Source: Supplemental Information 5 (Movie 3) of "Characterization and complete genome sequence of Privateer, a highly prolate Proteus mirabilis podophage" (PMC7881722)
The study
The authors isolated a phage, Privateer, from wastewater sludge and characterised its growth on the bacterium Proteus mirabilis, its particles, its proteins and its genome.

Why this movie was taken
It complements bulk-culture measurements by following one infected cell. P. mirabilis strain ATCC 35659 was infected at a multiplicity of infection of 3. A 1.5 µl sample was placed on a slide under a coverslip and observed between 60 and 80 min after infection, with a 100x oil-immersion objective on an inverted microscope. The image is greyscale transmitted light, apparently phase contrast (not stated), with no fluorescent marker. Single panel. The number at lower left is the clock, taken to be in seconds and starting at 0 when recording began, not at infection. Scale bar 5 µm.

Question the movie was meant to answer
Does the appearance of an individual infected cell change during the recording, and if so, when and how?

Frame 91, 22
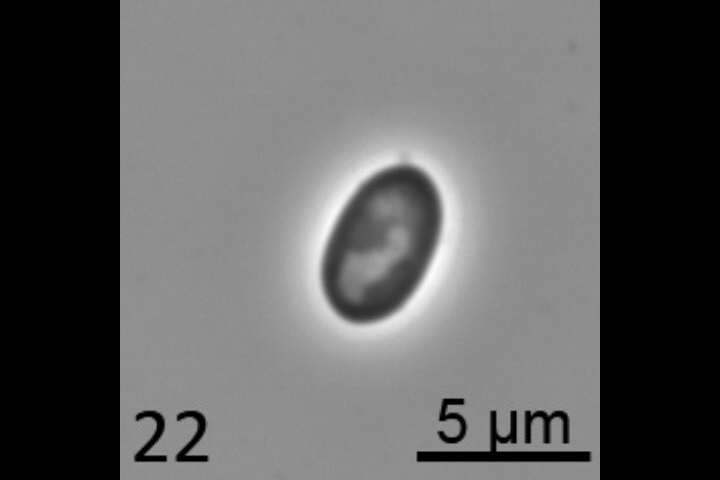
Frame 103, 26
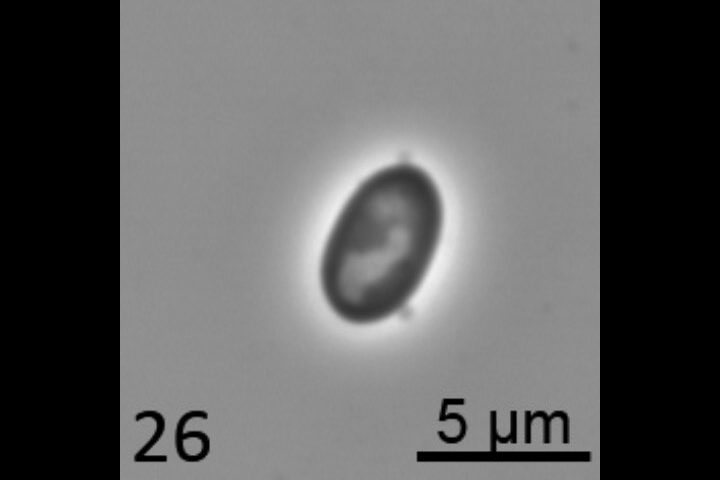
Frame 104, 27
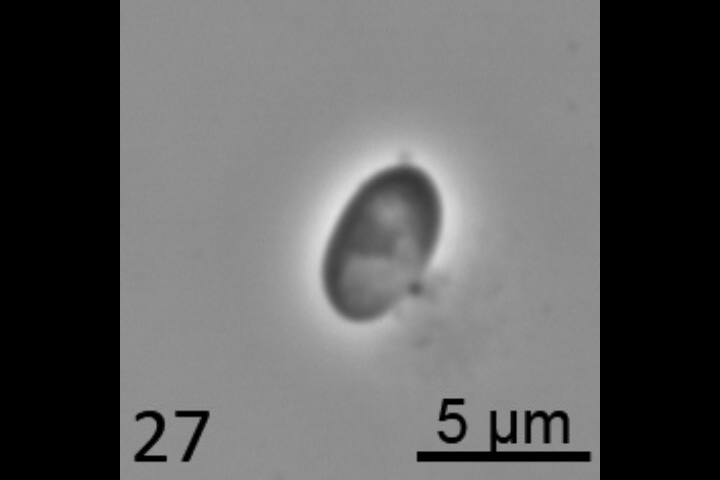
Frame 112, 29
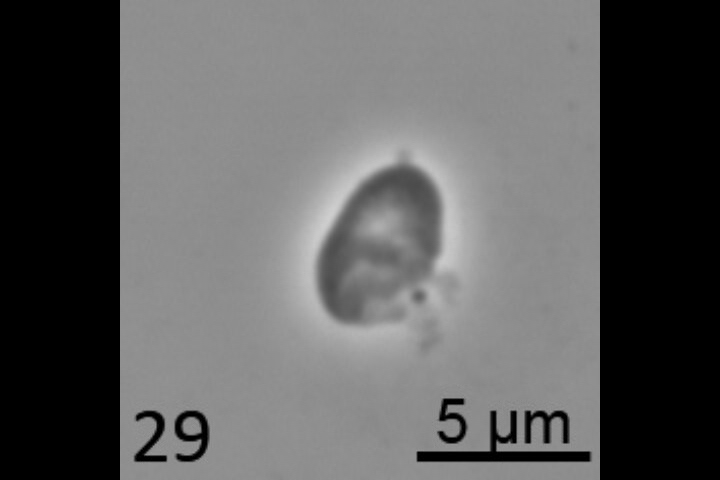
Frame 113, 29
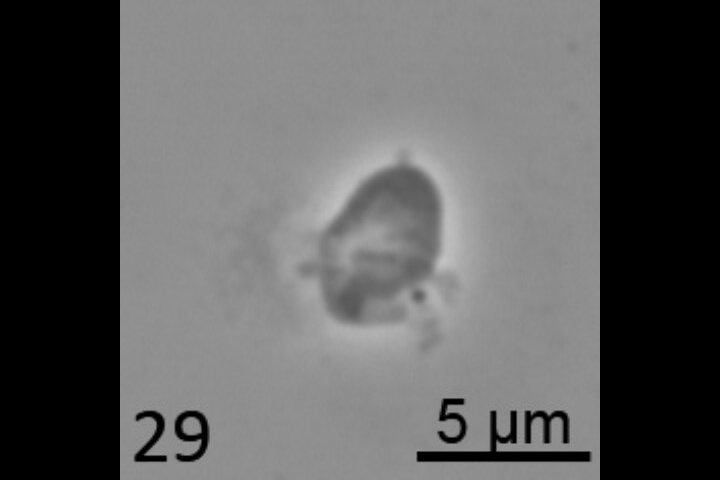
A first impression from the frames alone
One cell bursts twice: the envelope re-bulges after the first rupture and fails on the opposite flank about 2 s later. Seen: the first breach opens and its outflow nearly stops. The opposite flank then moves outward (about 0.15 µm by the notes, clock 28-29), and a new cloud bursts out there within one frame. Known: a cell open to the medium should lose turgor at once, and lambda lysis is usually described as release through one opening. Inference: part of the interior stayed, or became again, an osmotically closed compartment that took up water against a cut wall. The burst would then be a two-stage release, which a one-compartment pop does not predict. Elastic unfolding of a cut wall could mimic the bulge, but explains the second cloud less well.

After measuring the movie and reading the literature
One infected cell bursts twice, two seconds apart
In one of three filmed cells, a phage-infected bacterium burst on one side, kept most of the material on its other side, widened again for about two seconds, and then burst on that opposite side.

No test of mechanism was possible: there is no dye, osmolarity change or fast imaging, and the double burst is seen in 1 of 3 cells.

The cell is an infected Proteus mirabilis, an ovoid of 4.9 x 2.9 µm. A tiny bleb appears at the lower-right flank about 2 s before anything else happens. At frame 104 that flank fails: most of the dark material beneath it disappears in one frame and a cloud spreads mainly to the lower right.

The rest of the cell does not empty. The left flank and upper cap keep most of their density, although the left flank pales steadily, and the outflow signal decays over the next eight frames without quite stopping. The outline first draws in: the left flank by about 0.05 µm and the measured sector area by 4%. It then widens faster and faster. By frame 112 the left flank stands 0.16 µm outside its original position, against a pre-lysis scatter of 0.01 µm, and the area is 10% above its minimum. Background debris does not move, and difference images show an advancing rim rather than a focus change. At frame 113 the left flank loses most of its remaining density in one frame and a second cloud leaves to the left, with no new outflow at the first site. The cap then fades. The observation is confirmed, including the 0.15 µm bulge.

The interpretation is partly supported. Shrinkage, accelerating widening and an abrupt burst are what a closed compartment taking up water against a weakening wall would do, and a cut wall relaxing elastically should move fastest at the start. But a swelling gel without a sealed membrane, progressive wall failure, coverslip pressure, or a tear running out of view are not excluded. The paling could be a leak, and the far cap does not expand.

In Supplement 3 one breach is followed by slow loss; its torn lip splays by a similar distance with no second cloud, and one side had crept out before the only breach. Both caution against reading a bulge as pressure. In Supplement 4 a single opening spreads along the cell.

The passages read in the source paper report only an abrupt explosion, and the two figures opened plot no single-cell lysis. Nearest is lambda: release through a single hole in most cells, although cells carry about 2.3 holin rafts and some spanin-mutant ghosts have more than one bleb. Multiple weak sites are thus known; a timed second burst after re-swelling was not found in the passages read. The search covered open papers only, and an old film study could not be opened.

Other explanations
1. Swelling cytoplasm/DNA/phage gel with no sealed membrane (about 0.25). For: much residue is gel-like and stays in place; site 1 stays open. Against: the second loss is abrupt, within one frame. Not excluded.
2. Elastic gaping of the cut wall, or progressive wall digestion and failure without re-pressurising (about 0.2). For: the right lip splays, and in Supp 3 a lip splays 0.16 µm with no burst. Against: passive recoil should be fastest at first and slow down; here the flank first moves in, then accelerates out, and a cloud is thrown out.
3. One tear travelling round the cell above or below the focal plane (about 0.08). For: upper and lower surfaces are not resolved; the bottom sector also lights up at 113. Against: the pole between the sites stays continuous, and site 2 keeps its contents until a single frame.
4. Coverslip squeezing a softened cell (about 0.07). For: 1.5 µl under a coverslip may leave a gap near the cell width, 2.9 µm. Against: neither other cell shows a second burst; the gap is not known.
5. Drift, focus or splicing artefact: rejected.

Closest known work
Nearest: PMC10865782 (opened), lambda lysis. Same: explosive local blowout; about 2.3 holin rafts per cell, so several possible sites; in spanin-mutant, EDTA-treated cells most ghosts bear one to two polar blebs, and 11% a sidewall bleb as well. Different: release in most cells described as through a single hole; no timed second burst, retained contents or re-swelling in the passages read. What is left as new: the order and timing of two bursts in one untreated cell, with retained contents and widening between them.
PMC8289217 (opened): T4/T7 explosive lysis of E. coli scored by one site per cell or round cell; no second burst in passages read.
PMC4834629 (opened): endolysin-driven explosive lysis in Pseudomonas; membrane fragments curl and self-anneal, which makes resealing plausible; no two-stage burst in passages read.
PMC12642591 (opened): N4, another podophage, lyses "rapidly and completely" after rounding.
PMC7815802 (opened): tailocin release by explosive lysis; no second burst in passages read.
The 1933 film study PMC2132229 could not be opened.

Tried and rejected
- Drift or refocus as the cause of the bulge: debris drift under 0.01 µm. One registration value, frame 113 in the left patch, is a false lock caused by the cloud and was discarded.
- Spliced or repeated frames around the event: none seen; periodic bumps are the clock changing. A clock skip lies later (31 to 35, frames 124-126).
- Edge tracking across the torn sector (45-90°) flips between features and was not used.
- Pre-existing bleb as the site of the second burst: no.
- Repeat as a second cloud in the other two movies: not found. Edge tracks there are reliable only on intact arcs; in Supp 4 the edge drifts before lysis, so no bulge claim is made.
- Against the reading, kept: small slow edge drift on the right flank (about 0.03-0.05 µm over the first 80 frames); residual motion at site 1; steady paling before the second burst; about 0.05 µm swelling on one side of the Supp 3 cell before its only breach, so a late outward creep is not special to a second burst.

